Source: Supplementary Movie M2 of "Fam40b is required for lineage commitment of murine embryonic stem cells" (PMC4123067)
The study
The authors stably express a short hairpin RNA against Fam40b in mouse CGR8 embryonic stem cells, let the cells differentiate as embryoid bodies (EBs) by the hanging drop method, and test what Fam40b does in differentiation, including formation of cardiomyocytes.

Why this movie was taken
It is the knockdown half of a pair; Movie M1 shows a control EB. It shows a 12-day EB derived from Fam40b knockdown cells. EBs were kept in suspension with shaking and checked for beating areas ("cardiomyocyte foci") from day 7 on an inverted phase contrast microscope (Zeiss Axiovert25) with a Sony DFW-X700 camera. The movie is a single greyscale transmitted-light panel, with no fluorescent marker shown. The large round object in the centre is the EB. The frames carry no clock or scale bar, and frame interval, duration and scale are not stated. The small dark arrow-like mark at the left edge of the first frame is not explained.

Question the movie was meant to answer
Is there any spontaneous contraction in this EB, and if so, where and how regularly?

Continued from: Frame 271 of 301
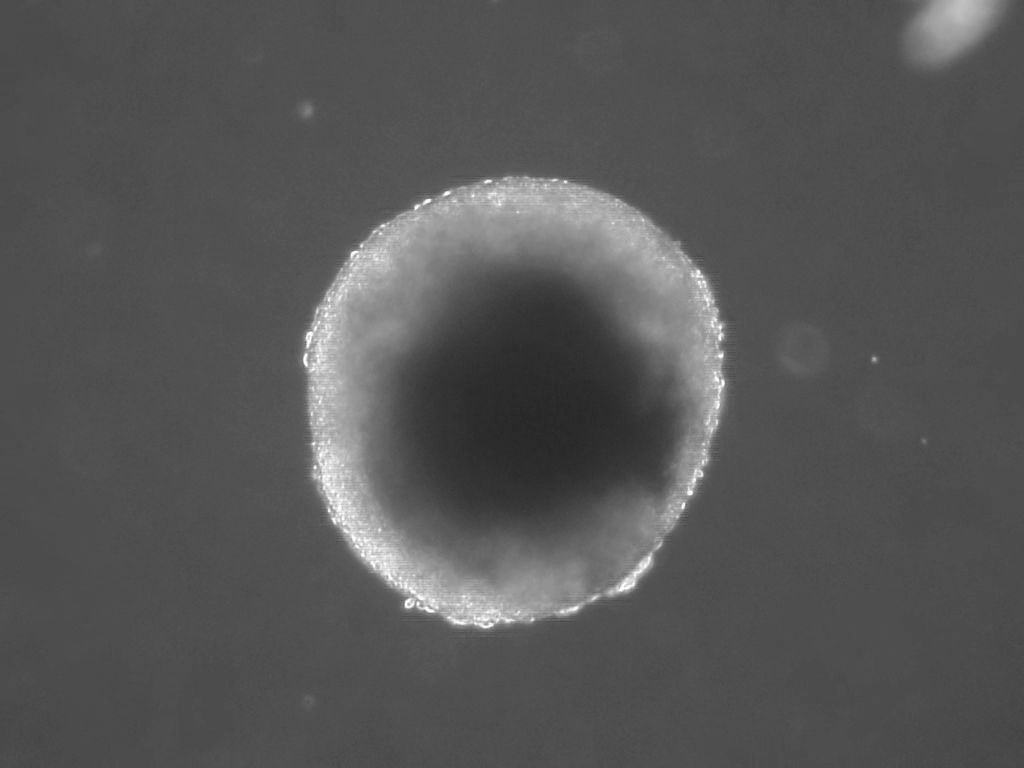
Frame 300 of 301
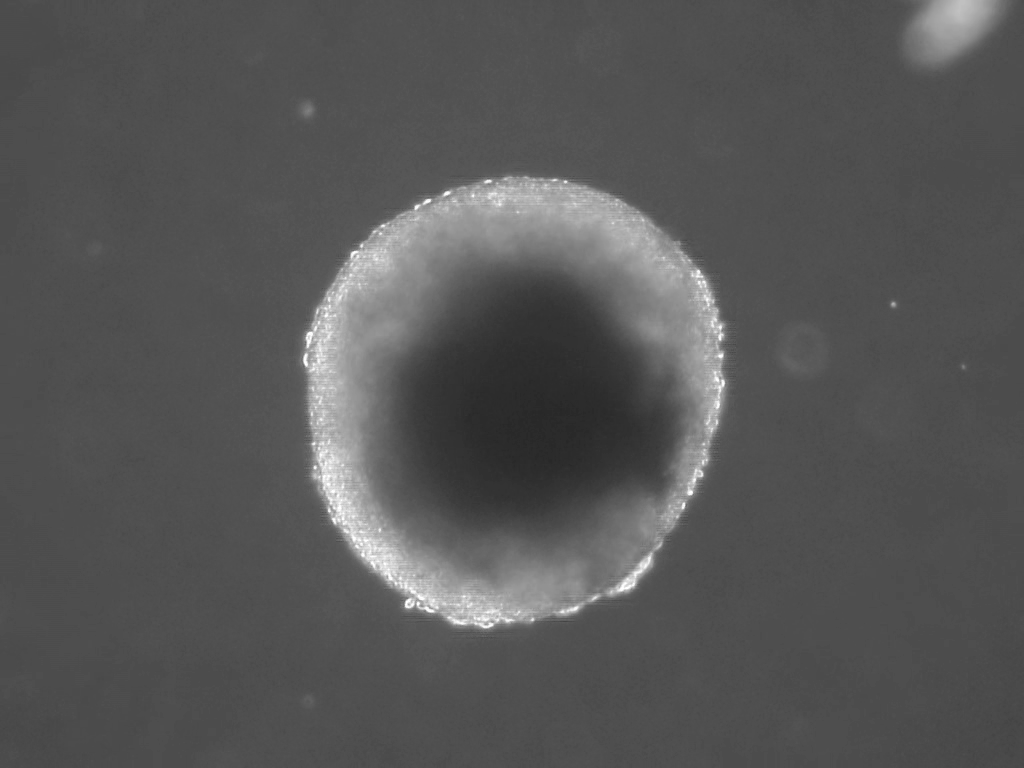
The EB reaches the end of the movie without a contraction. Its rim cells, attached clump and opaque-core margin hold their positions through this last stretch, while two particles in the medium beside it keep advancing in nearly even steps. The control EB contracts 16 times in a recording of similar length (314 frames); this one does not contract once.

The movie's answer is therefore no detectable spontaneous contraction, and so no focus to locate or rhythm to measure. The likeliest reading is that too few coupled, working cardiomyocytes formed in this knockdown EB. The block could lie well before the cardiac lineage: later work reports that Strip2 (Fam40b) is needed for mouse ES cells to begin differentiating, and that Strip2-silenced EBs keep strong tumorigenic potential at day 16 (PMC9637104). Cardiomyocytes that are silent, or too weak to move the tissue, remain possible. Cooling outside the incubator could also slow pacemaker firing, and the intact outline does not prove that the cells are healthy. Counts across many EBs and cardiac markers would be needed to decide.

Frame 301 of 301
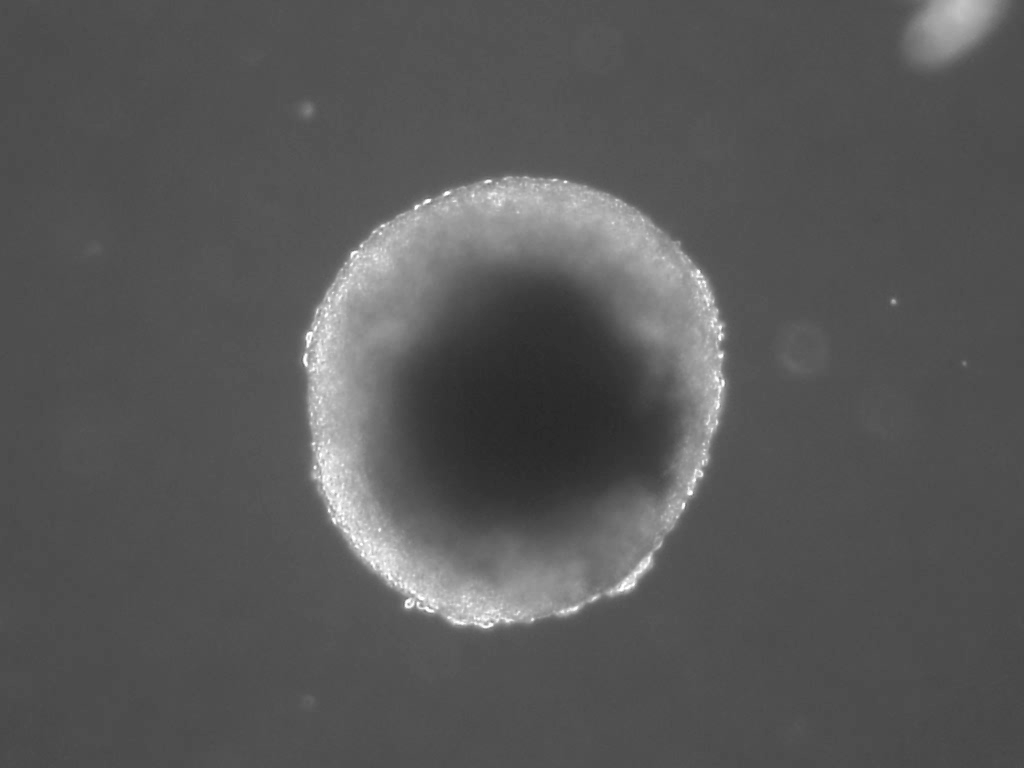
The EB ends the movie uncontracted: over this single-frame step its rim cells, the small clump on its lower edge and the notched margin of the opaque core keep their positions, while two small particles in the medium beside it move on slightly in the same direction. The rim looks finely frayed, line by line, in the earlier of the two frames and smooth in the later one, but this affects opposite flanks together without moving the surface-attached cells, so it is probably a video-line artefact rather than a twitch.

One more still frame adds little to the conclusion. The knockdown EB shows no detectable coordinated contraction, which fits a lack of working cardiomyocyte foci. It does not reveal whether Fam40b loss kept cardiomyocytes from forming or left them present but silent, weak or too deeply buried to move the tissue.

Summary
Mouse embryoid bodies can form beating foci when mesoderm yields cardiomyocytes. In other work, pacemaker-like cells fire spontaneously, gap junctions spread excitation, and calcium-triggered sarcomere shortening pulls on surrounding tissue. The control EB in Movie M1 does this: it contracts 16 times in 314 frames, every 17–22 frames, each beat lasting three or four frames and displacing its margin by roughly 1% of its width. This 12-day EB, made from Fam40b knockdown cells, showed only the cohesion of an aggregate. From frame 1 to frame 301 its outline, surface-attached cells and opaque-core margin stayed in place in every frame, without local shortening, recoil or gradual tightening. Particles in the medium kept moving, so the recording was live; their smooth drift says nothing about beating, because particles beside the control EB also drift on steadily. Cell adhesion and cortical tension probably maintained the EB's shape. Real elapsed time cannot be given because the frame interval is unstated. Fam40b loss may have limited cardiomyocyte formation or function, perhaps by holding cells back before they commit to any lineage: later work reports that Strip2 (Fam40b) is needed for mouse ES cells to start differentiating (PMC9637104). No cell type was identified here.

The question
I detected no spontaneous contraction, so there was no focus to locate and no rhythm to measure. For tissue-deforming beating the movie answers clearly: about 15 control beats would have fitted into it, and repeated movements well below 1% of the EB's width would have shown at the rim. Brief single twitches are excluded too, since every frame was followed. A minute, regular sideways jitter, about every four frames, moves opposite flanks together in the same direction, so it belongs to the recording and not to a focus. What could still be missed is movement along the viewing axis, weak activity deep in the opaque core, where small displacements are harder to see, or pauses longer than the movie. This single EB cannot show how often beating fails, whether cardiomyocytes are absent, or whether Fam40b knockdown caused the stillness.

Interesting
The opaque core is off-centre and its margin notched throughout, and the clearer rim on its nearer side is about half as thick as elsewhere. It could reflect uneven thickness, regional differentiation or dead tissue. I am confident of the asymmetry, but not its cause. Sections stained for lineage markers, hypoxia and cleaved caspase-3 would test this.

Rounded cells and a small clump remain on the lower edge through frame 301. They could be dying cells, incompletely integrated cells or local outgrowth; their persistence is clear, but their identity is not. Viability dyes, E-cadherin staining and longer imaging, with control EBs, would distinguish these.

Particles follow curved paths around the EB. One beside the lower flank turns by about 45 degrees as it passes between frames 36 and 301, and one beside the opposite, upper flank bends the other way, so both paths wrap around the tissue. The EB probably diverts bulk flow, which could affect shear and nutrient exchange; convection within the dish is an alternative. I am confident of the curvature and moderately sure of its cause. Tracer beads imaged with and without the EB would test it.

